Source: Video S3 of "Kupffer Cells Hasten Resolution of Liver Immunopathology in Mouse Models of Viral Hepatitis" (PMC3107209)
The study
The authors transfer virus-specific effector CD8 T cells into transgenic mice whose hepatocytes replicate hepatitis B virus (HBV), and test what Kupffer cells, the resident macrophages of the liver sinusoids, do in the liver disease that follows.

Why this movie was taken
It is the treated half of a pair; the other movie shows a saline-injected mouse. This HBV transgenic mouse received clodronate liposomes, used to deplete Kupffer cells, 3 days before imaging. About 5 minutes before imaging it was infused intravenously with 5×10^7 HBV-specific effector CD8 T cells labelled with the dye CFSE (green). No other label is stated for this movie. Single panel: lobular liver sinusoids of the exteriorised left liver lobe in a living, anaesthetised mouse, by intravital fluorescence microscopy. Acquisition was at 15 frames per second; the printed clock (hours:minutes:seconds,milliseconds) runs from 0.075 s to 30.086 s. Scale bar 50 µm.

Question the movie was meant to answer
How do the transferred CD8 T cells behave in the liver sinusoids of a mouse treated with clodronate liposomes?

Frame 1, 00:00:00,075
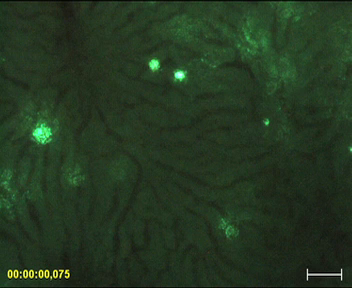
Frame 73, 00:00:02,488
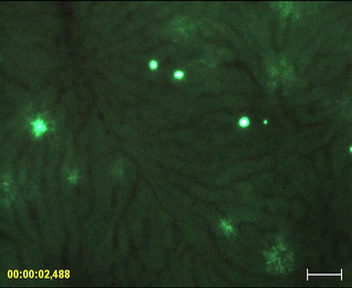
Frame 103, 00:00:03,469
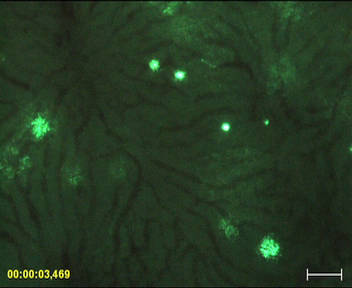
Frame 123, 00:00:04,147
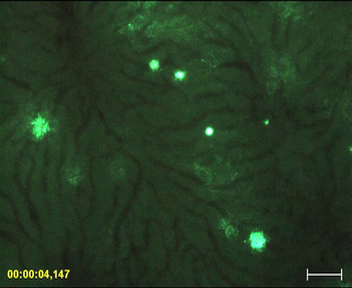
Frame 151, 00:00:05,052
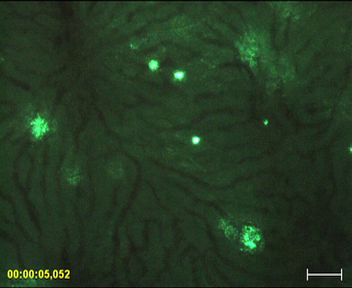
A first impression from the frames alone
A brief focus change reveals a hidden layer of held compact sources. Seen: at frame 73 the ring-like patch and both faint left-hand patches tighten into small brighter spots, while the superficial sinusoid pattern softens. By frame 78 they are broad again. All three keep their places to the end of the movie. This favours compact deep sources, probably held T cells or fragments, over diffuse tissue autofluorescence, which the notes left open for the left-hand pair. It also means that counting only sharp superficial cells underestimates retention over 30 s, which matters when treatments are compared.

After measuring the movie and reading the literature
A tissue twitch briefly sharpens blurred green patches
In one movie the liver moved once for about 0.15 seconds and all three named blurred, unmoving green patches tightened without changing total light, so each holds a source more compact than it looks; whether those sources are held T cells is likely but untested.

The finding concerns three blurred green patches in a clodronate-treated HBV mouse: a ring-like one at lower right and two faint ones on the left. The first reader saw them shrink briefly and inferred a hidden layer of held compact sources, probably T cells.

What could not be tested comes first. There is no recording before T cell infusion, no emission spectrum and no z-stack. The best substitute, the colour of the light gained during the event, does not separate the two left patches from tissue, although the ring differs from it.

The shrinkage itself is real: 3 of 3 named patches, in one event, in one movie. Each narrowed and brightened centrally while its total light stayed within 7%. Four hundred background positions showed nothing comparable, and no other moment in the movie did. The field slid about one pixel and returned, and sinusoid contrast fell in two of three boxes. Only two distinct images carry it. It was not general: of ten broad static spots, six rose and four in the hazy upper right did not. Sharp superficial cells tightened slightly, not blurred. The cause of the movement is unseen.

So these three patches contain sources more compact than they appear, and probably deeper. That they are T cells or fragments is inference. In favour, their whole-patch colour lies nearer drifting labelled cells than tissue, and labelled cells that arrive and stop can take this broad form: one in this movie, two in the saline movie. Against, the dim cells' colour range overlaps tissue, the event-light colour is unhelpful or adverse, and the patches are much dimmer than the arriving cell. I put this at 0.75 for the ring and 0.6 and 0.5 for the left pair. The left pair stays put to the end within about one pixel while dimming by about a fifth to a quarter; the ring is overlapped after about frame 153.

The claim that sharp-cell counting underestimates retention and matters between treatments is not shown. Broad patches occur in both movies; the published measure is a ratio among passing cells, and passages read do not state which depths were scored. Tissue-recovery counts show no treatment difference. My automatic count failed.

Figure 1, Figure S1 and the video legends do not mention it. Motion artefact, including axial, is known (PMC7187339). What remains is one instance of a familiar imaging effect and a modest counting caveat.

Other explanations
1. Diffuse autofluorescence with no compact source. Against: central gain with steady total in 3 of 3 patches, absent at 400 background positions. About 0.05. It may still describe the 4 of 10 upper-right spots that did not tighten.
2. Compact autofluorescent bodies (residual macrophages, vitamin A, pigment). For: event-light colour of left 1 and left 2 is compatible with tissue; no pre-infusion image. Against: whole-patch B/G 0.40, unlike the yellower compact spots in S2 (0.32-0.34); but the ring's event-light B/G (0.347) is close to those spots, which counts against CFSE. About 0.2 for ring, 0.35 for left 1, 0.45 for left 2.
3. CFSE debris, free or inside surviving phagocytes. For: low total light. Against: few F4/80+ cells remain after clodronate (Fig S1A). Falls within the reader's 'cells or fragments'; cannot be separated from whole cells.
4. Codec or duplicate-frame artefact. Against: two distinct images, coherent shift, normal clock. About 0.02.
5. Claim that sharp-cell counting underestimates retention and matters for treatment comparison: not shown. Needed tests are a depth-resolved recount and the authors' scoring rule; neither is available. Broad patches occur under both treatments, and the published measure is a ratio among cells seen passing.

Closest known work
Nearest opened: PMC7187339 (passages), a review of motion artefacts in two-photon intravital imaging. Same: physiological motion disturbs XY and axial planes; liver depth limit about 100 µm for single-photon confocal. Left as new: only the particular instance, an accidental refocus showing that three patches in this movie are more compact than they look.
PMC3107209 (source, opened): same movie; sticking fraction reported without mention of depth in passages read.
PMC7527534 (opened, keyword passages): liver live-imaging review; nothing returned on out-of-focus counting.
PMC11630812 (Guidotti 2015): attempted, not available.
PMC3543396: search result only.

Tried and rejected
Sinusoid-contrast detector missed the known event, so its S2 result is not used; the joint patch detector finds it. Automatic sharp/broad count picked up tissue texture (63 and 76 'broad'), so no undercount is claimed. First colour run ended in an error after useful output; rerun in a check. Event-light colour: unfavourable to CFSE for left 1 and left 2, unusable for the saturated bright left patch (R/G 0.701, B/G 1.461). Dimming (patches 0.76-0.80, raw tissue 0.93) uninterpretable because of focus drift and unknown camera offset. Total light as cell-versus-fragment test: undecidable with unknown depth.

